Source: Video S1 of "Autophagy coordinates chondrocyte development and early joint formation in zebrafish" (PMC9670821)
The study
The authors made a zebrafish line with a CRISPR knockout of atg13, a gene needed to start autophagy, and compared wild-type and mutant larvae to ask what autophagy does in cartilage and jaw joint development.

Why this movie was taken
It is one of a pair of jaw-movement movies, one wild type and one atg13 mutant, at 5 days post fertilization. The text cites the pair as Videos S2 and S3, while the files are captioned Videos S1 and S2. No genotype is printed in the frames; this one is probably the wild type, but that is unsure. It is a single panel of one live larva in greyscale transmitted light, with no fluorescent marker. The paper distinguishes two jaw movements: mouth movements (for feeding) and buccal movements (for breathing). The authors recorded high-speed movies of 1000 frames; this file has 81 frames. The frame interval and scale are not given, and there is no clock.

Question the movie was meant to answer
How often and how far does the larva move its jaw at the mouth and buccal joints?

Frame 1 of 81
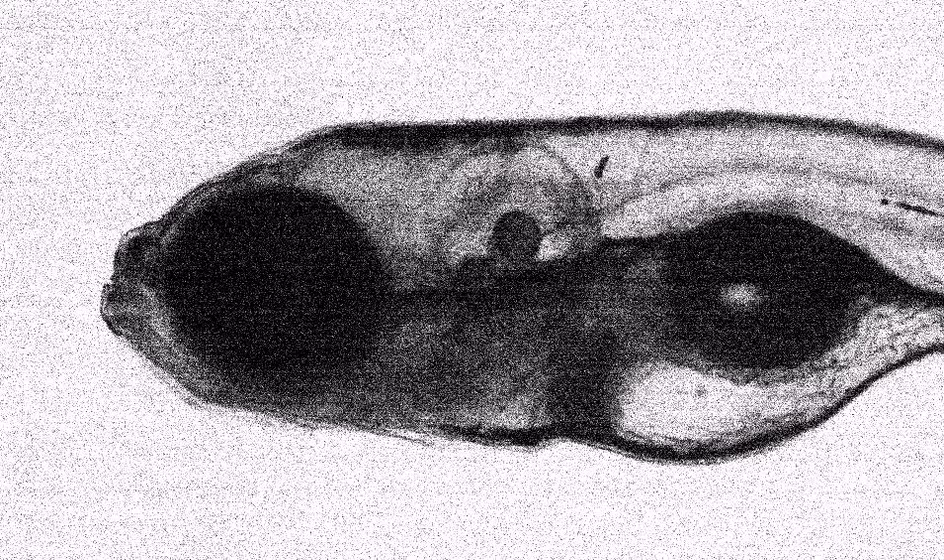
The system is the first working jaw of a zebrafish larva at 5 days, seen from the side, when the gas-filled swim bladder is already inflated and the animal is at the age when feeding begins. The skeleton is still largely cartilage: Meckel's cartilage forms the lower jaw and hinges on the palatoquadrate, while the ceratohyals form the floor of the mouth behind it. In zebrafish generally, the adductor mandibulae closes the mouth, and ventral muscles such as the sternohyoideus pull the hyoid down and back, widening the buccal cavity and helping to open the jaw. Brainstem motor neurons time these contractions, which draw water in and push it over the developing gills; at this age much oxygen still enters through the skin.

The movie tests how often and how far the mouth and buccal floor move, as a readout of how well joints and muscles work with or without Atg13-dependent autophagy. The genotype is not printed; this larva is probably wild type.

The jaw now seems to be closed or nearly so: the lower jaw tip meets the upper lip at a shallow notch, and the throat floor runs smoothly back beneath the eye with no marked bulge. The pigmented eye overlies much of the jaw skeleton, so motion must be read from the lips and ventral outline. One frame cannot separate rest from a pause between strokes.

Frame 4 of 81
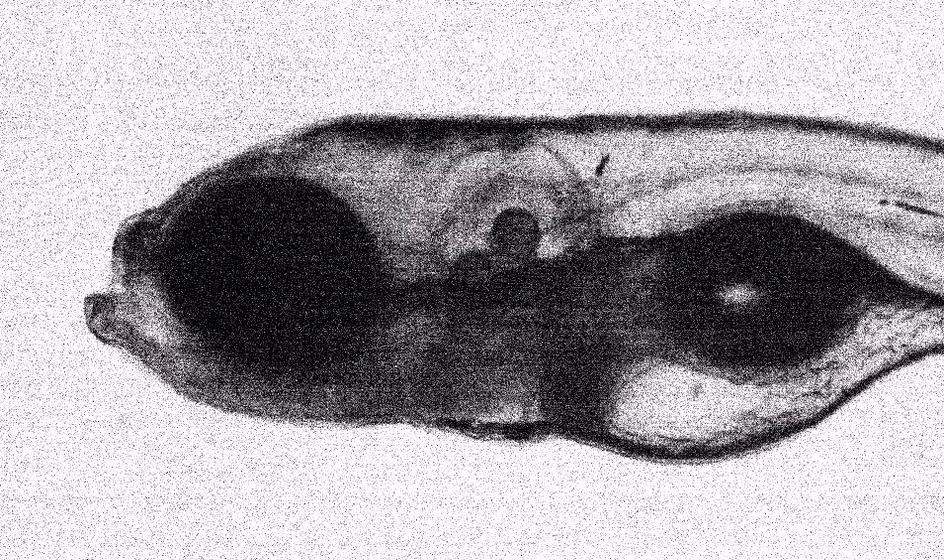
The larva makes its first mouth opening of the movie. The jaw stays closed through frames 2 and 3, so the closed posture in frame 1 was a held pause. By frame 4, within one frame interval, the lower lip has swung down and forward, leaving a clear gape. Meckel's cartilage has therefore rotated at its hinge with the palatoquadrate, so this jaw joint moves.

The snout, eye and ear rise slightly while the swim bladder stays put, so the head tilts up on the trunk. In feeding fish, epaxial muscles lift the skull this way, which widens the gape; they probably do so here.

The throat floor does not bulge: it rounds beneath the eye and draws up slightly behind it. This looks like a mouth movement without strong buccal expansion, perhaps with protractor hyoideus muscles pulling on the lower jaw. Buccal depression could still follow, and one opening cannot distinguish a feeding-type gape from a breath.

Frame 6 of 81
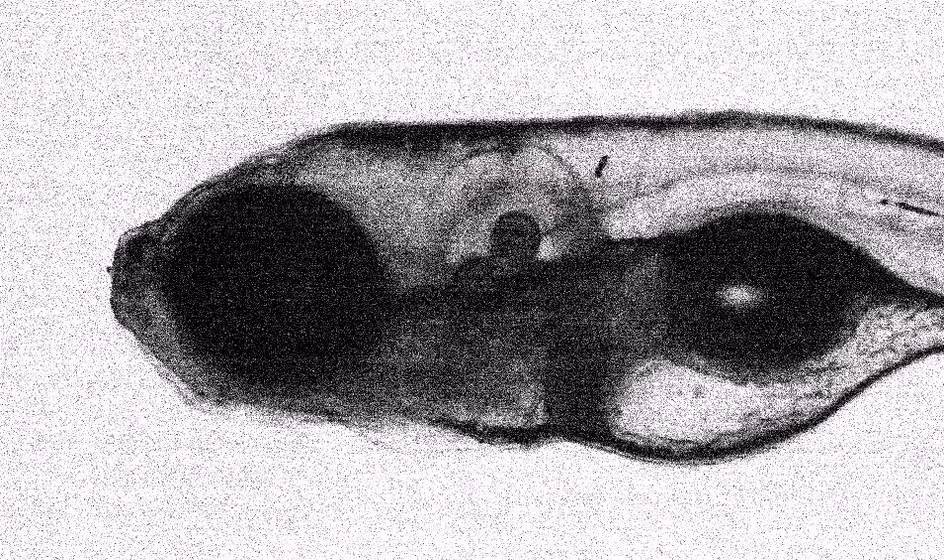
The larva shuts its mouth and the throat floor moves on a slightly later schedule, so the jaw and buccal joints are not simply moving as one. By frame 5 the lower jaw has swung up and back against the upper lip: Meckel's cartilage has reversed its rotation within one frame interval, probably pulled by the adductor mandibulae. The eye and ear sink as the head tilt relaxes, and are back at their starting height by frame 6.

As the mouth closes, the throat floor becomes fuller beneath and behind the eye, so the buccal depression left open earlier does appear, though modestly. By frame 6 the floor has risen again, to its resting level under the eye and above it farther back, leaving a sharp ventral corner that probably marks the front of the hyoid skeleton as the cavity is squeezed. A faint thin fold now hangs free below the throat behind the eye, probably the edge of the gill cover membrane lifting. Compression behind closed lips with the fold lifted would drive water back over the gills, but flow itself is not visible.

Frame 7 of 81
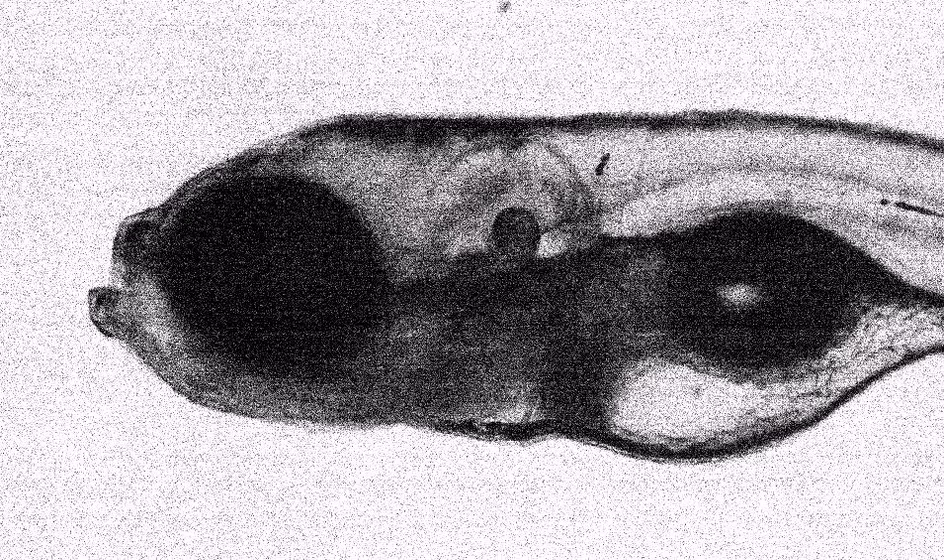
The larva opens its mouth a second time, only three frames after the first, so the opening repeats rather than being a lone gape. Within one frame interval Meckel's cartilage rotates down at its hinge again, carrying the lower lip below and in front of the upper lip. The eye and ear rise while the swim bladder holds still, so head lift accompanies the gape as it did before, which points to a repeated motor pattern.

The ventral corner under the eye smooths into a rounded curve, and the throat just ahead of the heart region draws up slightly. Probably the hyoid has moved forward and up as the protractor hyoideus pulls between it and the lower jaw. The thin fold below the throat is no longer seen. If it is the gill cover membrane, it has settled shut as the mouth opens, as expected of a valve in pumped breathing. That favours ventilation over a feeding strike, but two strokes do not settle it.

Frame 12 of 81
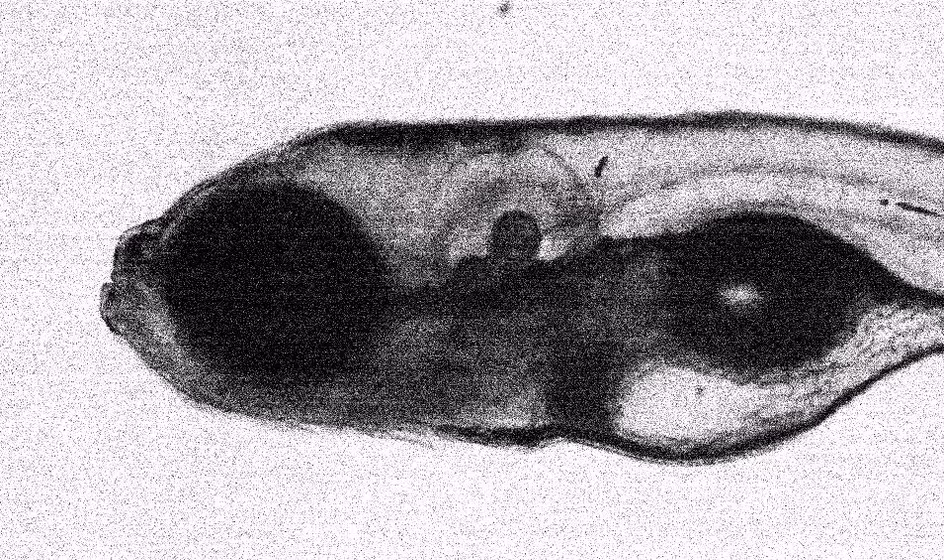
The larva closes its mouth after the second gape and then holds it shut, so the jaw works in short strokes separated by pauses of uneven length. Meckel's cartilage swings back up against the upper lip within one frame interval, by frame 8, while the raised eye and ear settle gradually and are nearly at rest by frame 12. The adductor mandibulae probably drives this closure, while little force may be needed to stay closed.

The buccal floor again follows its own course: in frame 8 the throat is still rounded and slightly full under the raised eye, and it eases to its resting outline over the next frames while the lips stay together. Fullness as the lips close repeats what followed the first gape and probably reflects the hyoid skeleton being lowered, then recoiling, but no sharp compression like that of frame 6 is caught this time. The thin fold below the throat returns and persists to frame 12; if it is the gill cover membrane, it is slack or slightly open, without showing continuing flow.

The closed pause, frames 8 to 12, is longer than the two-frame one before it, suggesting clustered or irregular strokes, although unknown sampling could hide brief openings.

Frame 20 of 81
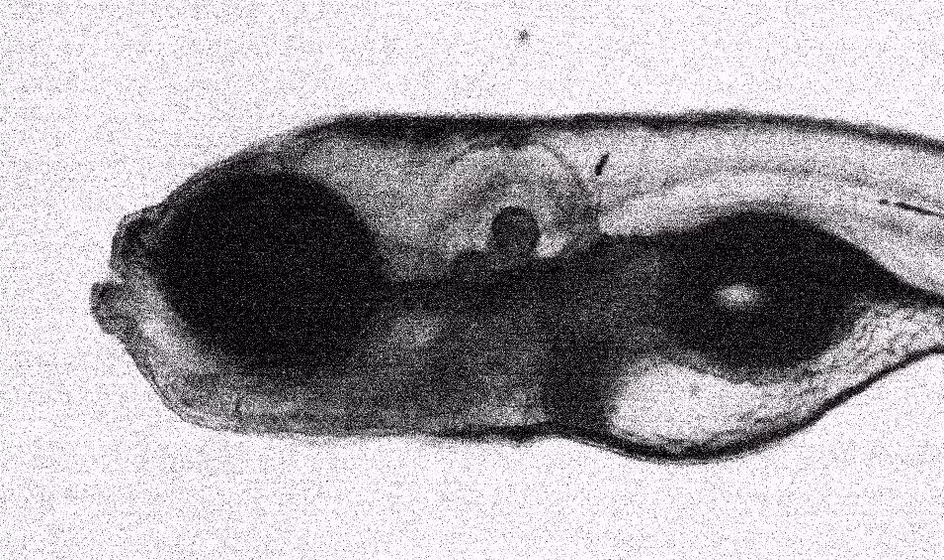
The larva breaks a long closed pause with its third opening, and this time a deep drop of the buccal floor follows as the jaw opens. The mouth stays shut through frame 18. At frame 19 the lower lip and the throat under the eye blur, so both are already moving, and the floor behind the eye has drawn up, not down, as expected if the protractor hyoideus first pulls the hyoid forward. By frame 20 Meckel's cartilage has swung the lower lip down and forward, and the throat floor forms a deep, squared bulge under the eye, lowered by roughly a tenth of an eye diameter. The tissue there passes more light, probably because it is stretched around a wider buccal cavity.

In the first two gapes, fullness came mainly as the mouth closed. Here the sternohyoideus probably pulls the hyoid down and back while the mouth is open, a combination suited to drawing in water. The eye and ear rise only in frame 20, against a nearly still swim bladder, so head lift goes with expansion. The fold below the throat is already gone in frame 19, as expected if the gill cover membrane seals before suction builds. This could be a stronger breath or a feeding-type stroke; no prey is visible.

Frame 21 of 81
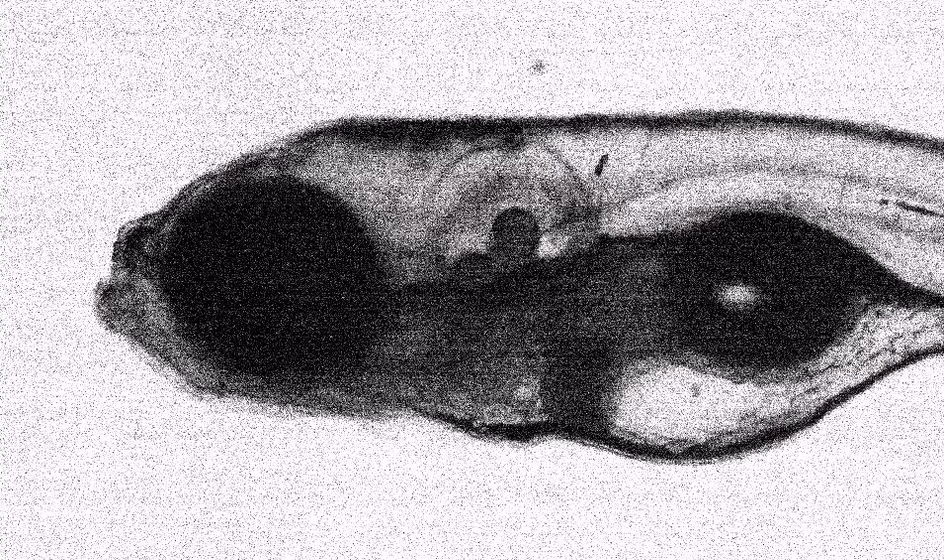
The larva compresses its buccal cavity and has probably already begun a fourth mouth opening. Within one frame interval the deep, squared bulge under the eye collapses into a shallow slope, its floor now above the resting level, and the tissue darkens again as it probably thickens and folds back together. The head lift falls by about half.

The lower lip, however, is not drawn back against the upper lip as it was after the first stroke. It sits ahead of its resting place, blurred and still moving, with the throat pulled up behind the eye. This posture closely matches frame 19, when the third stroke was starting, and not the closed, drawn-back lip of frame 6. The simplest reading is that the jaw closed between frames and Meckel's cartilage is swinging down again, probably with the protractor hyoideus pulling the hyoid forward. A slow, incomplete closure of the third stroke is the alternative.

Either way the hyoid has been released by the sternohyoideus and raised, by recoil or by the protractor hyoideus. Compression could push water back over the gills, although the lip position at that moment was not caught. The quick reversal fits a pumping stroke.

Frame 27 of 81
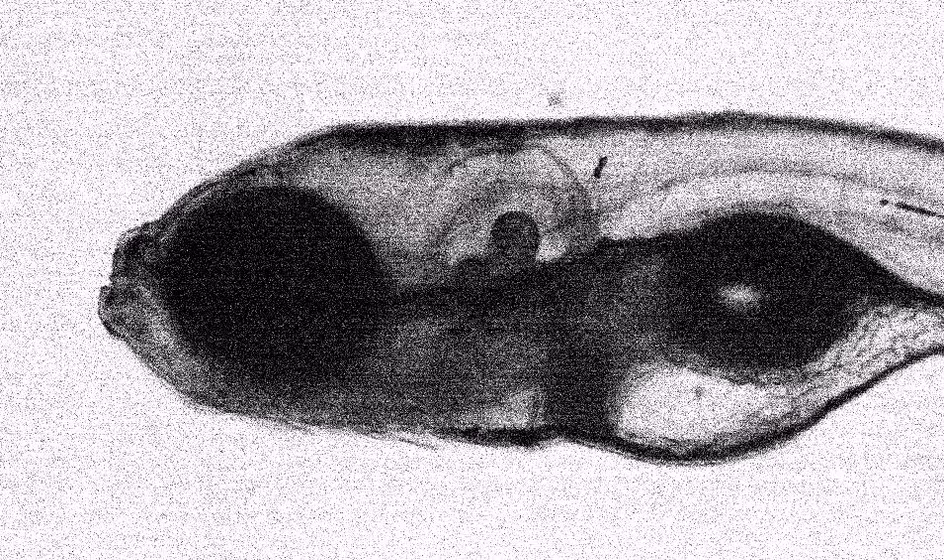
The larva completes a fourth stroke right after the third and then returns to a held, closed posture, with the jaw resetting faster than the head. In frame 22 the lips are slightly parted, the throat has dropped again into a rounded, fuller floor, and the eye and ear have risen afresh, almost to their height in frame 20. A renewed head lift would not be expected if the third stroke were simply relaxing, so it supports a second opening whose widest gape fell between frames. Epaxial muscles probably lift the skull again, while the sternohyoideus lowers the hyoid. The third and fourth strokes thus form a close pair, like the first two.

From frame 23 Meckel's cartilage holds the lower lip against the upper lip, probably after a pull from the adductor mandibulae. The eye and ear then sink steadily to rest by about frames 26 to 27, as expected if epaxial tension fades and the stretched tissues recoil.

The fold below the throat is absent in frame 22, returns by frame 23 and persists. If it is the gill cover membrane, it seals during the new expansion and is released after it, but its persistence in a still jaw suggests slackness rather than continued pumping.

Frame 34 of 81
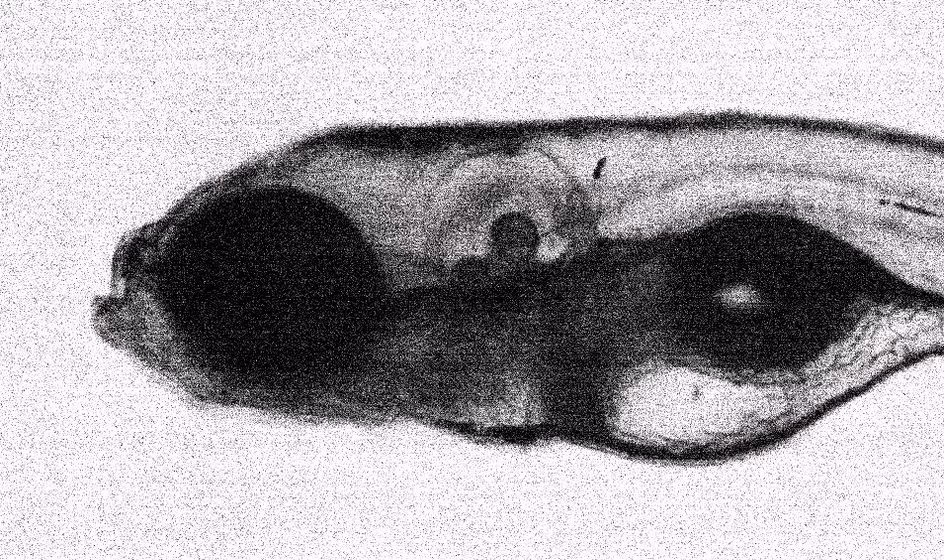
The larva ends another long closed pause with a fifth mouth opening, caught with the jaw down but the buccal floor not yet lowered. The lips stay together in every frame from 23 through 33. By frame 34, Meckel's cartilage has rotated at its hinge and carried the lower lip down and forward, opening a modest gape; the lip is still blurred, so it is probably still moving.

The buccal floor does not drop: its outline stays shallow under the eye and draws up behind it, while the fold below the throat disappears. The protractor hyoideus has probably pulled the hyoid forward and up while lowering the jaw, with little pull so far from the sternohyoideus. The same drawn-up throat marked the start of the third stroke in frame 19, so this may be an early phase rather than a weak stroke. If the fold is the gill cover membrane, it has again flattened shut as the mouth opened. The eye and ear do not rise, so this gape comes from the lower jaw alone, without head lift.

Pauses before the third and fifth openings are similar in length, about eleven frames, but too few strokes are visible to establish a rhythm.

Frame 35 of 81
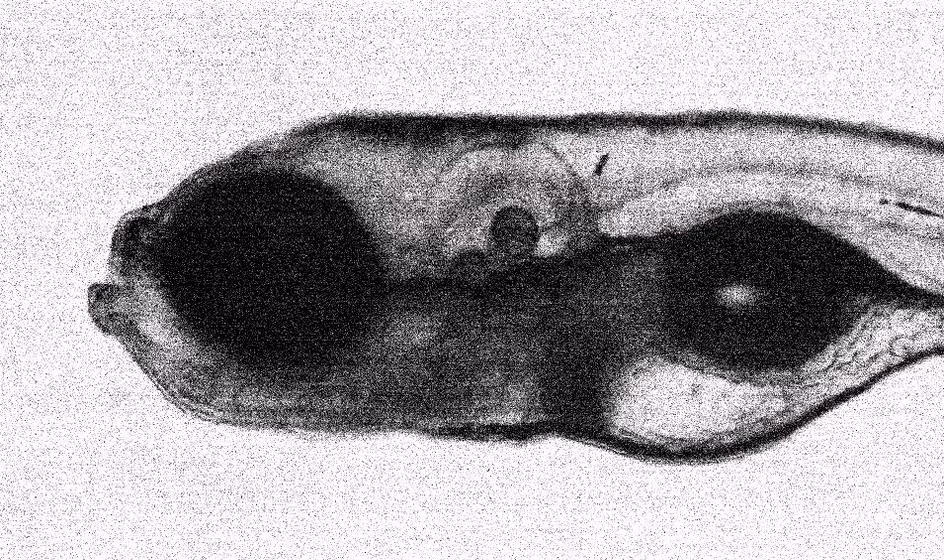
The larva turns its fifth mouth opening into a full stroke: the buccal floor now drops while the mouth is still open, so mouth and buccal movements overlap but the mouth leads. Within one frame interval the throat under the eye swells from a shallow slope into a deep, rounded floor, and its tissue passes more light, as in the third stroke. The sternohyoideus has probably begun pulling the hyoid down and back, enlarging the cavity while water can enter.

The eye and ear rise clearly against a nearly still swim bladder, and the upper lip lifts a little more than the lower, so most of the gape is now carried by the raised skull. Epaxial muscles probably lift it, adding to Meckel's cartilage rotation.

Head lift therefore comes with buccal expansion rather than with the first parting of the lips, as it did from frame 19 to 20. Front-to-back expansion like this is typical of suction feeding in other fish, but also suits a deep breath.

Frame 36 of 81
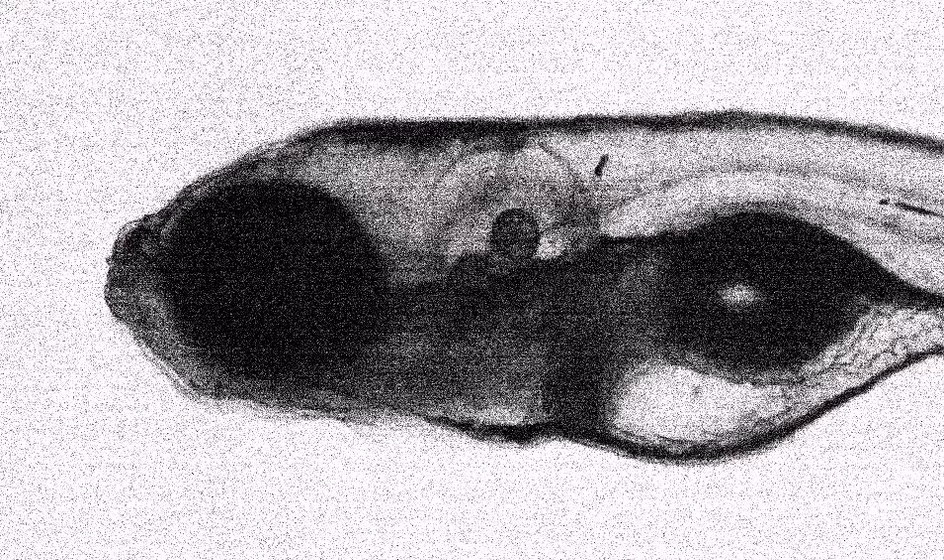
The larva ends its fifth stroke by closing the mouth and compressing the buccal cavity within the same frame interval. Meckel's cartilage swings up and back on its hinge until the lower lip meets the upper lip, most likely pulled by the adductor mandibulae. The deep floor under the eye rises above its resting level and its tissue darkens again, as expected if the stretched throat wall folds back together around a smaller cavity.

This is the posture caught after the first stroke in frame 6: lower lip drawn back, floor raised and a ventral corner under the eye, which probably marks the front of the hyoid as the cavity is squeezed. Water still inside would have to leave mainly past the gills, although the flow and its timing within the interval are not visible.

The eye drops clearly and the ear slightly while the swim bladder stays nearly put, so the head lift is relaxing too, probably as epaxial tension falls. Both joints reverse quickly, with no sign of sticking.

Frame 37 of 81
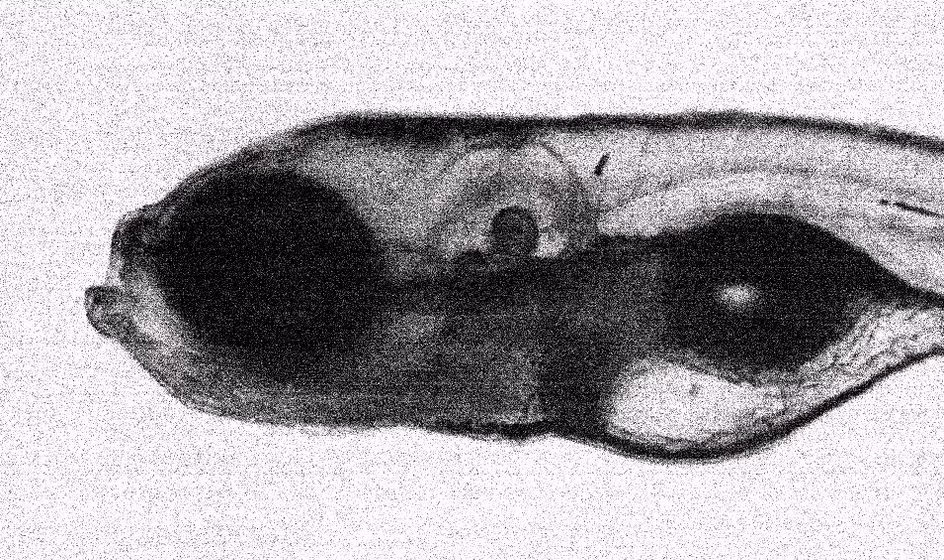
The larva opens its mouth for a sixth time just one frame after closing, so the fifth and sixth strokes form a close pair, as the first two and probably the third and fourth did. This supports bursts of strokes separated by longer rests; clustered gaping with quiet intervals is one of two patterns known in larvae of this age [PMC8265374].

Within one frame interval Meckel's cartilage swings down and forward, parting the lips widely, and a pale strip between them is probably skin stretched at the mouth corner. The buccal floor has already dropped: the ventral corner under the eye gives way to a deep, rounded throat whose front part passes more light. The protractor hyoideus probably lowers the jaw while the sternohyoideus draws the hyoid down and back, with the two overlapping more closely than in frame 34.

The eye and ear rise against a nearly still swim bladder, so head lift returns, probably through epaxial contraction. Both joints can evidently repeat a large excursion without a long rest. Rapid repetition suits ventilation, but does not rule out feeding-type movements.

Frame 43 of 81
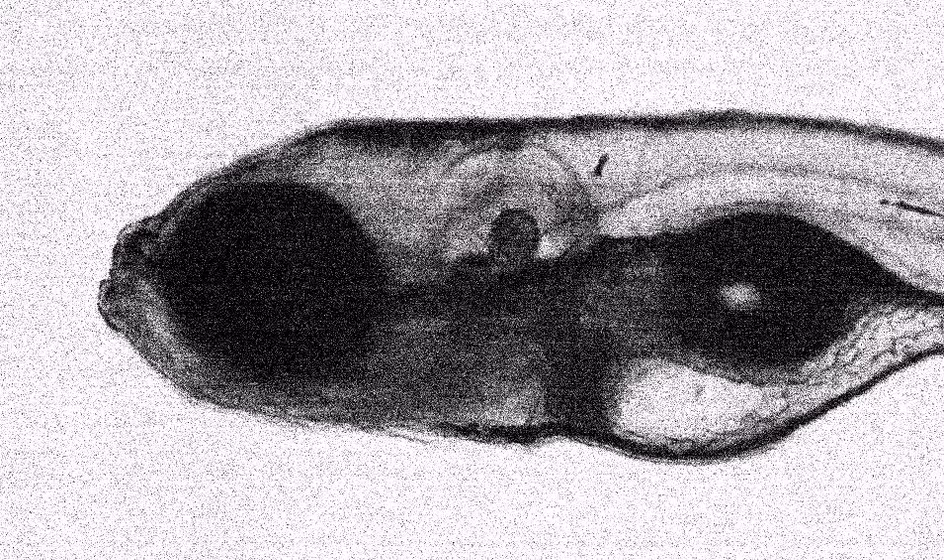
The larva ends its sixth stroke and rests, so the fifth and sixth openings stay a pair rather than starting a longer run. Within one frame interval, by frame 38, Meckel's cartilage swings up and back until the lower lip meets the upper lip at the usual shallow notch, probably under the adductor mandibulae. The lips then stay together through frame 43.

The head settles more slowly: the eye sinks quickly at first, then ever more gently, and about a third of the lift is still there at frame 43 while the swim bladder holds nearly still. Epaxial tension is probably fading and stretched tissue recoiling. The throat under the eye stays rounded as the lips close, then changes little. The hyoid has probably not recoiled as fast as the jaw, although retained water could also hold the floor out.

The thin fold below the throat is back by frame 38 and remains in the still jaw, which again suggests a slack gill cover membrane rather than ongoing outflow. Full closure straight after two large strokes shows no sign of joint sticking or obvious fatigue.

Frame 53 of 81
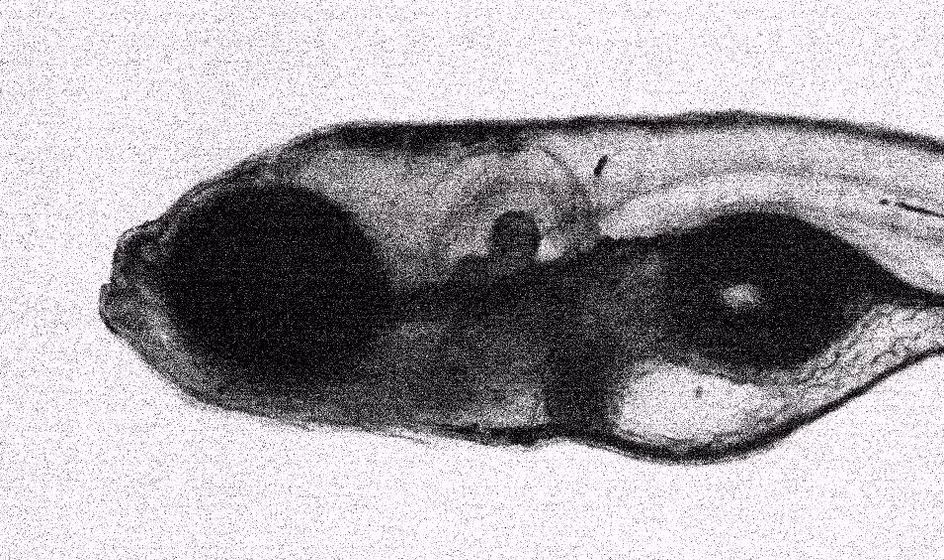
The larva keeps its jaw at rest, and this becomes the longest pause of the movie so far: the lips stay together in every frame from 38 to 53, against about eleven frames before the third and fifth strokes. Meckel's cartilage stays against the upper lip and the throat floor under the eye keeps its shallow, rounded outline, so neither joint makes a stroke. An opening could only hide between frames, and even that would probably leave the head raised, which it does not.

Instead, the eye and upper lip finish sinking to their starting height by about frame 48 and then hold, while the swim bladder stays put. The skull therefore takes some ten frames to settle after the jaw has closed, as expected of passive neck recoil or slowly fading epaxial tension. The brainstem circuit probably pauses between bursts, and skin gas exchange may make such rests affordable at this age; in zebrafish larvae generally, breathing stays irregular until about 8 days [PMC9923008]. The thin fold below the throat persists without strokes, further supporting slackness rather than pumping.

